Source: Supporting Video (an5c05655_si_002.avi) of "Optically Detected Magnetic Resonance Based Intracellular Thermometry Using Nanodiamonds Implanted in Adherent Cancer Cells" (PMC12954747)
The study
The authors put fluorescent nanodiamonds containing nitrogen-vacancy centres into adherent U251 human glioblastoma cells, use them as intracellular temperature sensors, and image where they lie relative to other cell components.

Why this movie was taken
It is the live counterpart of a static figure of cells that have taken up nanodiamonds. No drug treatment is stated for it. Single panel: bright-field image in grey, with a fluorescence overlay in a red-orange-yellow-white scale, most likely MitoTracker Deep Red (mitochondria; brighter means more signal). Small dark red spots are most likely nanodiamonds, shown in red in the matching figure; this is inferred, as the frames carry no labels. In the figure lysosomes were also stained (LysoTracker Green), but no green channel is evident here. The matching figure was confocal, with slices under 1 µm. 31 frames; frame interval, total duration and scale are not given.

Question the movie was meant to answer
How do the cells, the nanodiamonds and the mitochondria behave over time, if they change at all?

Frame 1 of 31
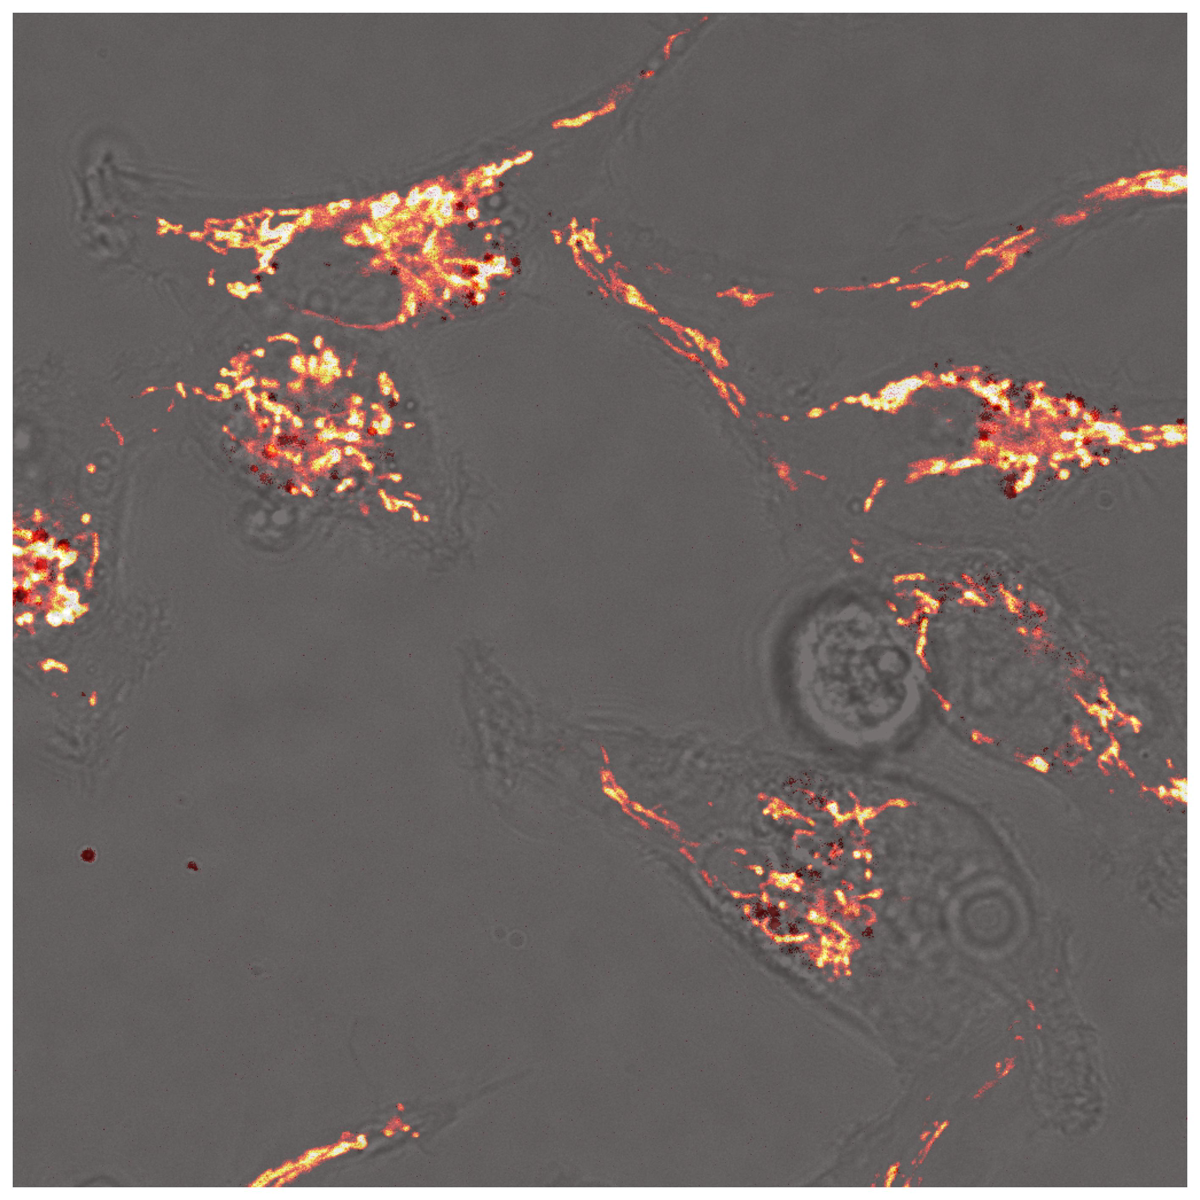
These U251 glioblastoma cells are spread on their substrate and have taken up nanodiamonds, whose nitrogen-vacancy centres can report local temperature. Mitochondria make ATP by respiration and release heat as they do so. MitoTracker Deep Red loads into them largely according to membrane potential, so the strong signal in most cells suggests their mitochondria were polarised when stained.

The mitochondria crowd around signal-free nuclei and line up in files along the thin processes, as expected if microtubules organise and carry them. Their form differs between cells: one elongated cell holds a dense, interconnected mass beside its nucleus, while its rounder neighbour has mostly short rods and separate tubules.

The probable nanodiamonds cluster beside the nucleus among the mitochondria. In other cells, endocytosed particles are delivered to endosomes and lysosomes that dynein gathers there, so these are probably enclosed in vesicles rather than inside mitochondria. Two particles lie on bare substrate and give a reference for drift.

One rounded, granular cell lacks mitochondrial signal; it may be dying, or mitotic with its mitochondria above the thin optical slice. The movie can now test whether particles travel, mitochondria remodel and cells stay attached; a single frame shows none of these.

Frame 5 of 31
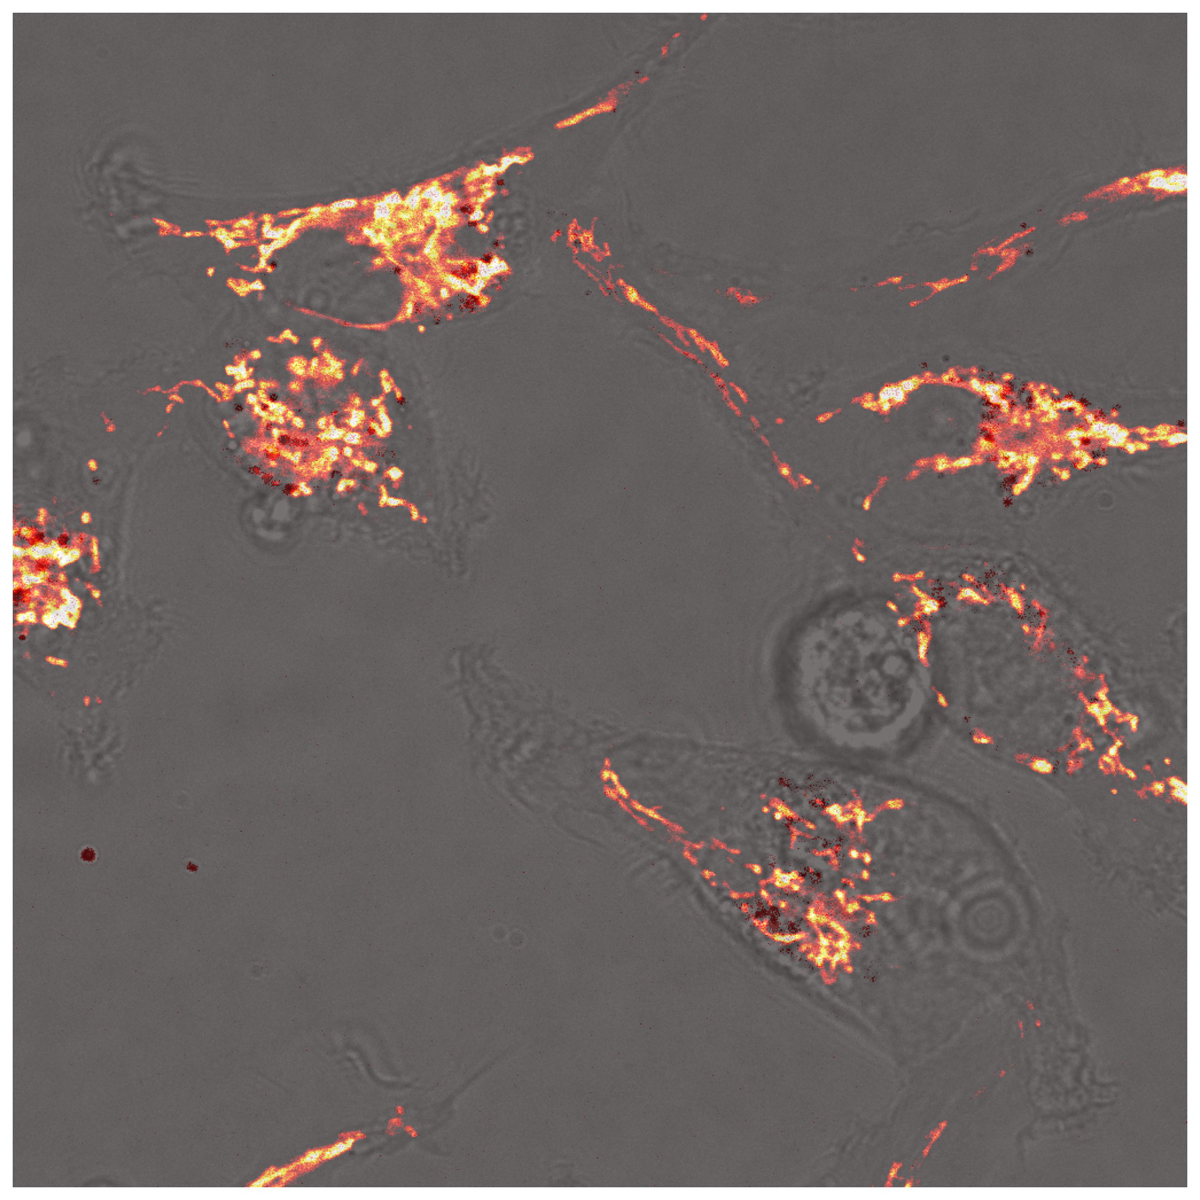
The cells are alive and active while staying attached: mitochondria and probable nanodiamonds shift locally, though the two particles on bare substrate hold still, so this is not stage drift. In the rounder cell, separate mitochondrial pieces in the thin process become a nearly continuous strand reaching the cell body by frame 5. Sliding along microtubules, elongation or fusion could each produce this; so could a tubule settling into the thin optical slice. Two long thin processes near the elongated cell lose roughly half of their mitochondrial signal, through transport, local depolarisation or a change in height. A general loss of polarisation is unlikely, as every cell body keeps or slightly gains signal.

Probable nanodiamonds change places over short distances but remain mostly perinuclear, which fits vesicles jostled and hauled by motors, with no common direction yet.

The large cell's thin leading edge ruffles and creeps outward, and a curved ruffle appears beside another cell's process, probably driven by actin assembly. The rounded cell stays round and without mitochondrial signal, so its fate remains open.

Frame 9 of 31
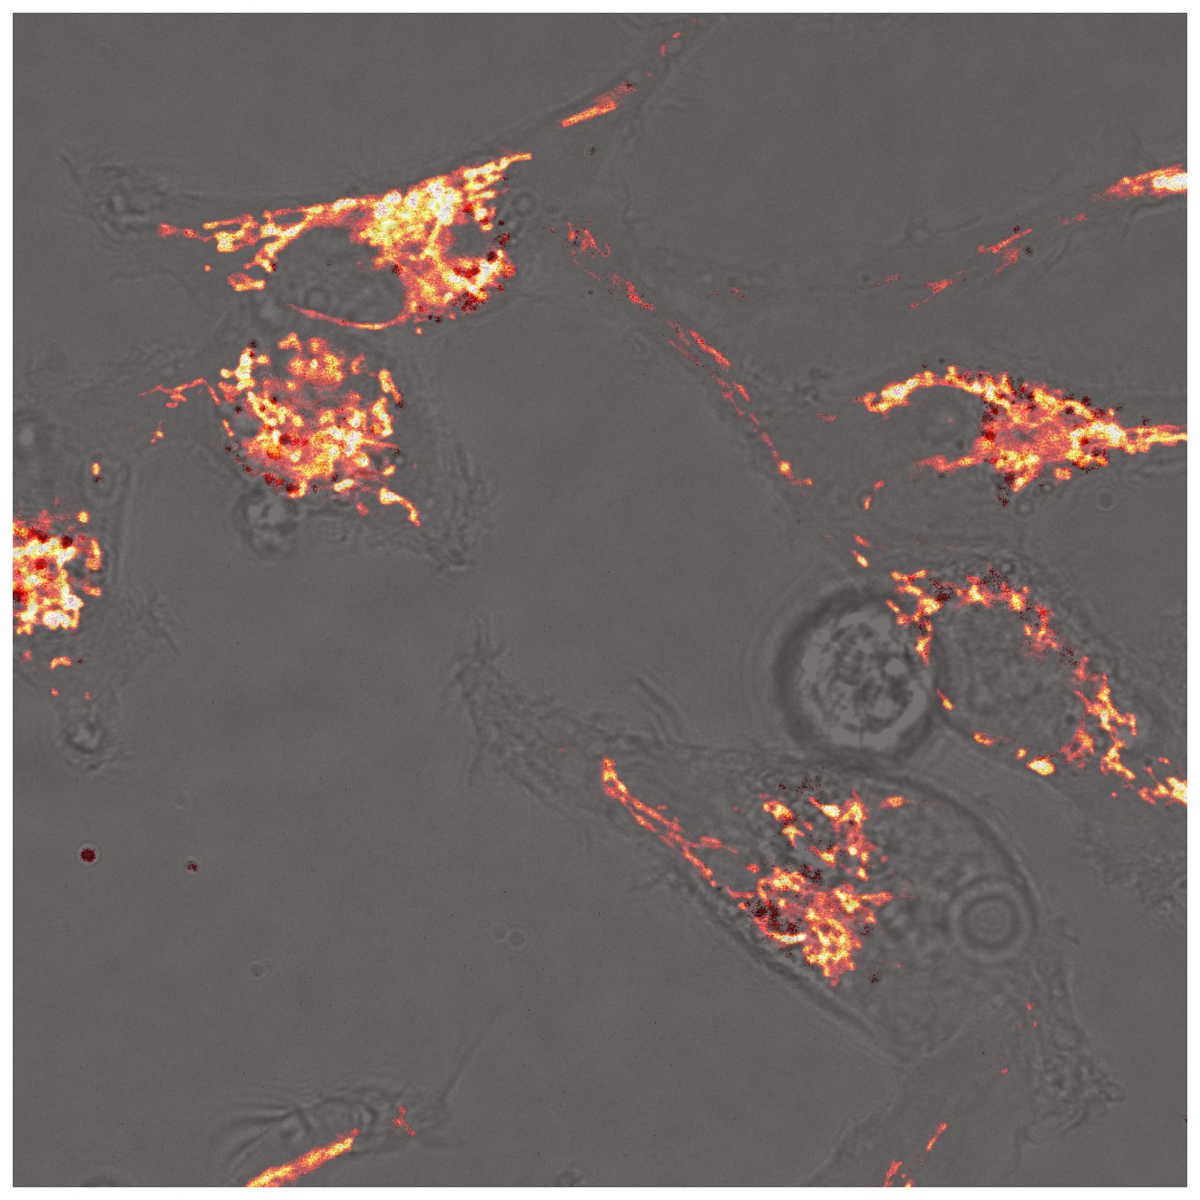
The cells keep reshaping their edges while their perinuclear mitochondria hold position and signal. The separate mitochondria-filled process below the large cell builds its single curved ruffle into a broad, folded sheet, and the elongated cell's far end flattens from a curl into a pointed tip; both probably reflect actin assembly, as do short spikes along the large cell's lower margin and lower process. At the opposite extreme, the lower protrusion of the leftmost cell pulls back toward its body, probably through actomyosin contraction and loss of adhesion.

MitoTracker signal in the two thin processes falls to about a fifth or less of its starting level, while the elongated cell's body is unchanged and the large cell's body gains. The larger substrate particle keeps its size, so a focus shift of the whole field explains this poorly; transport out of the processes, local depolarisation or the processes rising out of the thin slice all remain possible.

Probable nanodiamonds gather at the elongated cell's mitochondrial margin from about frame 7, by short vesicle movements or by entering focus. The rounded cell has neither divided nor respread.

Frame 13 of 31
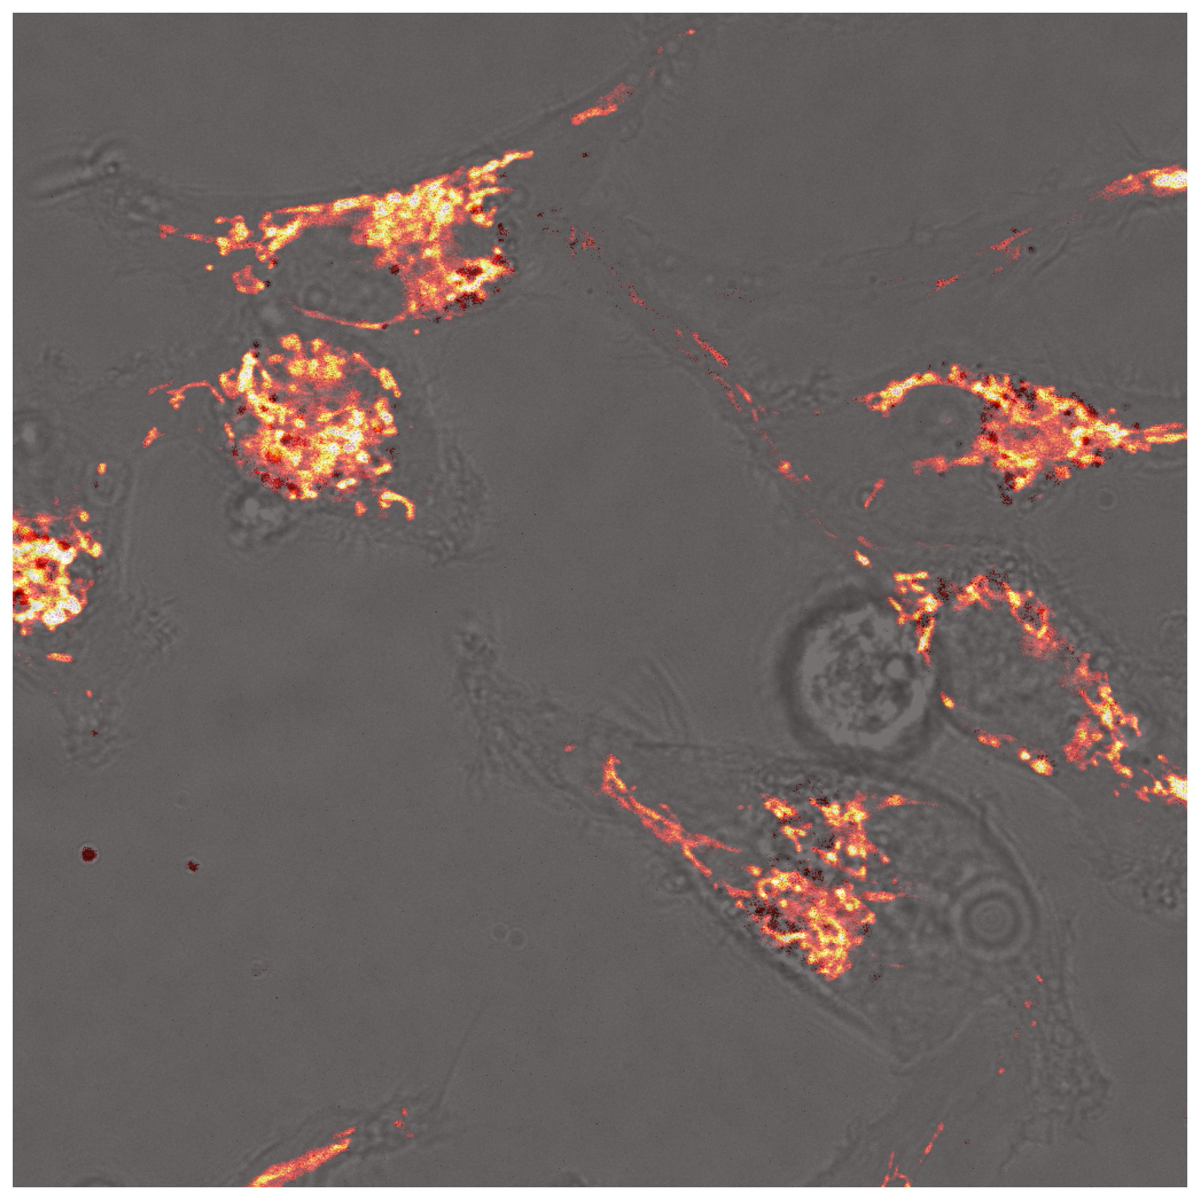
The cells keep ruffling while mitochondria rearrange mainly by local bending and short displacements. The elongated cell, whose far end had flattened to a point, throws out a refractile fold beyond that tip by frames 11–12, probably an actin-driven ruffle lifting off the substrate. Curved ruffles persist at the large cell's upper margin, while the folded sheet beside the mitochondria-filled process sinks into a low, flat edge by frame 13, as when a ruffle collapses back.

In the rounder cell, a tubule at the lower margin bends into a hook. In its opposite process, a thin thread links two mitochondrial pieces at frame 10, then is gone, leaving a compact separate piece. That could be fission or retraction, or a thread leaving the slice.

A few probable nanodiamonds now appear away from nuclei: one in the leftmost cell's lower protrusion from frame 11, others near the base of the elongated cell's process. Outward vesicle transport could place them there, but no travel path is visible. Mitochondrial signal begins to part between cells: the thin processes fall below a tenth of their start and the elongated cell slips slightly, while the large cell and the cell beside the rounded one are nearly half again as bright. Opposite trends argue against simple bleaching; redistribution, changed polarisation and differences in cell height all remain. The rounded cell has neither divided nor respread.

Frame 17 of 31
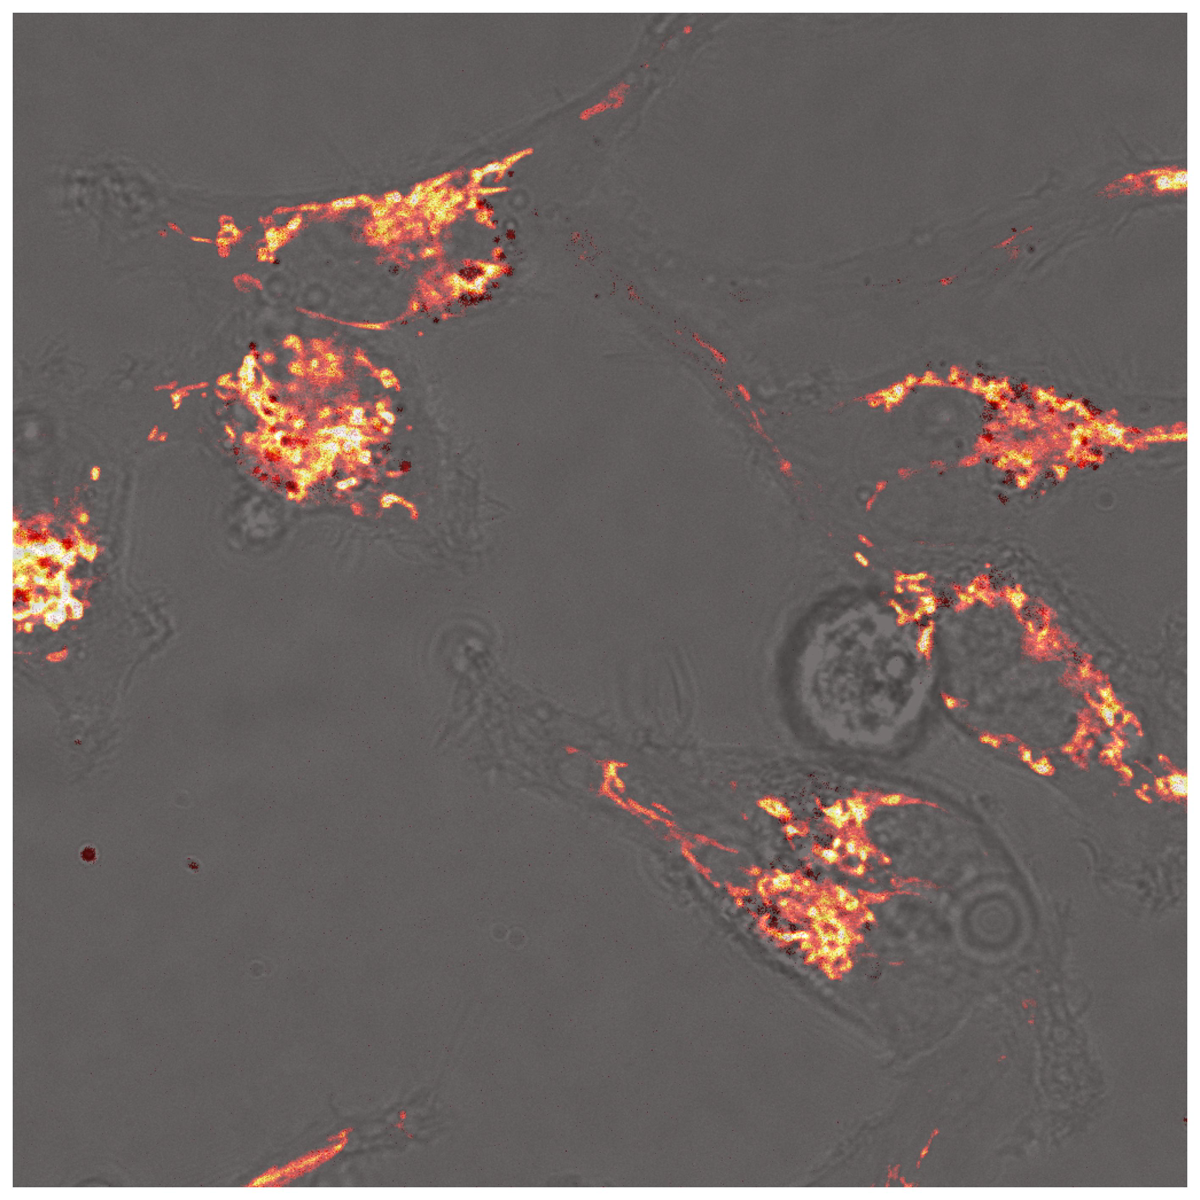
The cells keep remodelling their actin-rich edges from moment to moment without moving their bodies. The elongated cell's refractile fold does not persist: by frame 17 it has settled into a broad, textured lamella, as when a ruffle collapses back. Meanwhile the large cell's far tip becomes a rounded, refractile knob, probably lifting from the substrate.

Mitochondria stay perinuclear and mostly shift in place, but their signal now clearly diverges: the elongated cell drops by about a quarter in this interval while the large cell rises by about a fifth and thin tubules reach slightly farther from its perinuclear mass. In the elongated cell, a small mitochondrial ring beside the nucleus flattens into a narrow oval, and an outer cluster stands more clearly apart from the main network. Its tubules may be bending or pulling apart; fission is not shown.

The probable nanodiamond in the leftmost cell's protrusion steps nearer the tip by frame 15 and then holds, as a vesicle that moves briefly and pauses would. Another appears abruptly at the rounder cell's margin at frame 17, with no visible approach, so it may have entered the slice. The smaller substrate particle dims to about a third at frame 15 and returns while the larger particle and all cell bodies hold steady, so a single faint spot can flicker without the whole field losing focus. The rounded cell still shows no division or respreading.

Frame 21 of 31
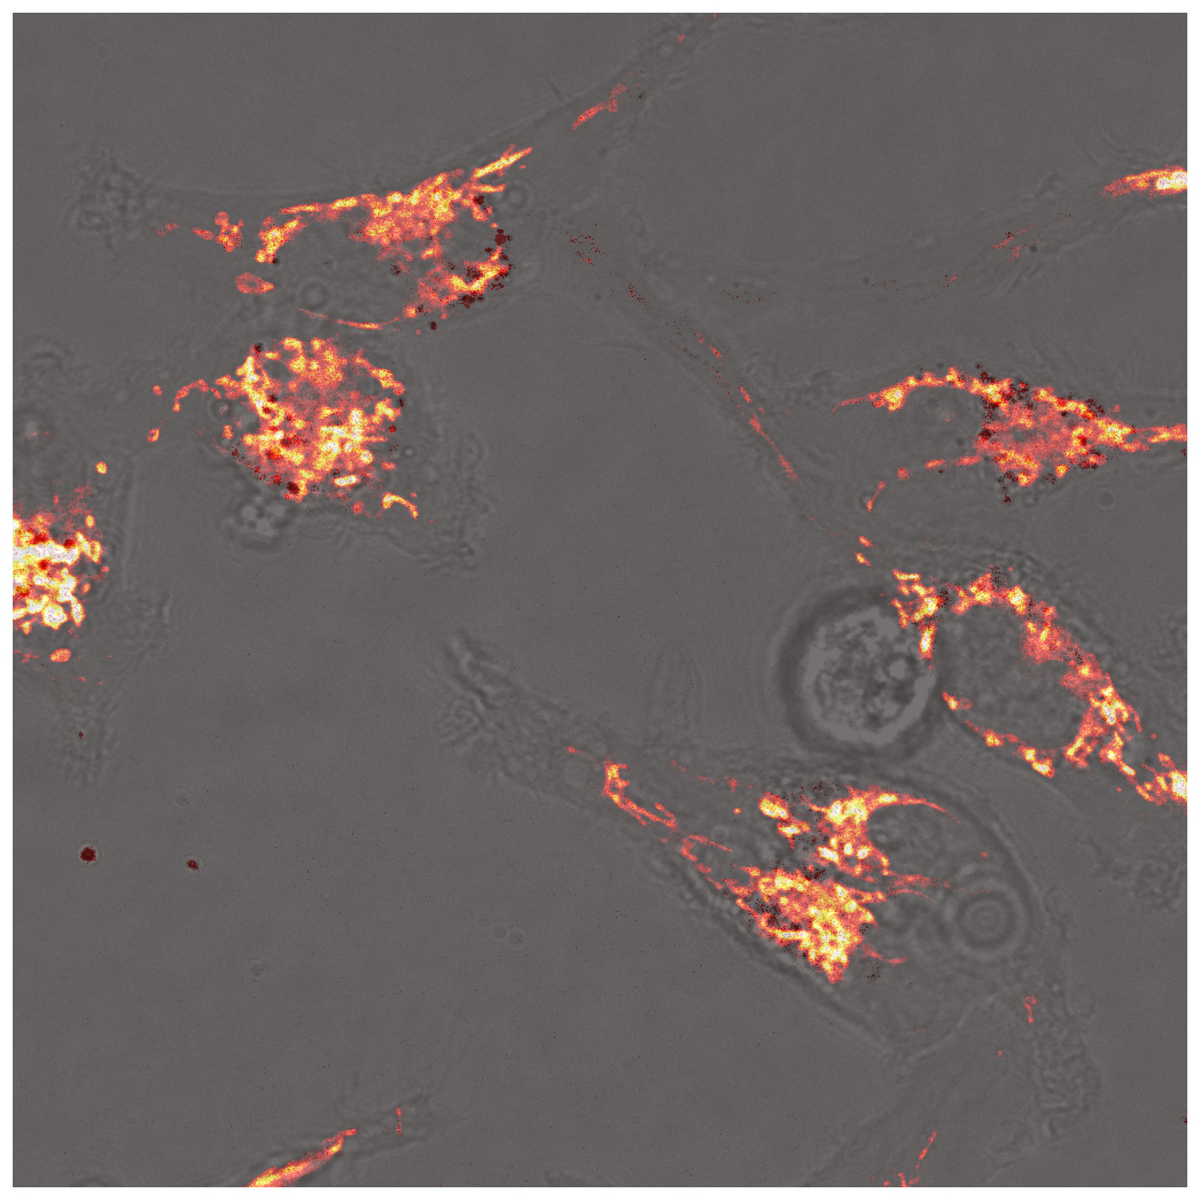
The cells keep turning over their surface folds while their mitochondria stay perinuclear but diverge further in signal: the elongated cell is down to about three-fifths of its start, whereas the large cell and the cell beside the rounded one have doubled. The large cell's knob is transient: by frame 21 it has opened into an elongated fold, as expected if actin and membrane tension keep reshaping the tip. The rounder cell loses the pointed projections on its lower lamella from frame 19, and the bulge beneath its body resolves into several clear compartments, possibly vacuoles or small blebs.

In the large cell's process, the mitochondrial strand develops a gap around frame 20, while cell-body tubules stay in view. Fission, sliding or a local height change could produce that gap. In the rounder cell's process, a branched piece becomes an arc with a separate outer dot, but the dot fades and returns, so fission is unproven.

Probable nanodiamonds in the elongated cell clear from the centre of a mitochondrial patch, and a larger cluster appears at the nearby outer margin, perhaps by short vesicle movements; the fading mitochondria around them may also uncover particles already there. Those along the rounder cell's margin change place without traceable paths, while the one in the leftmost cell's protrusion barely moves. The rounded cell still shows no division or respreading.

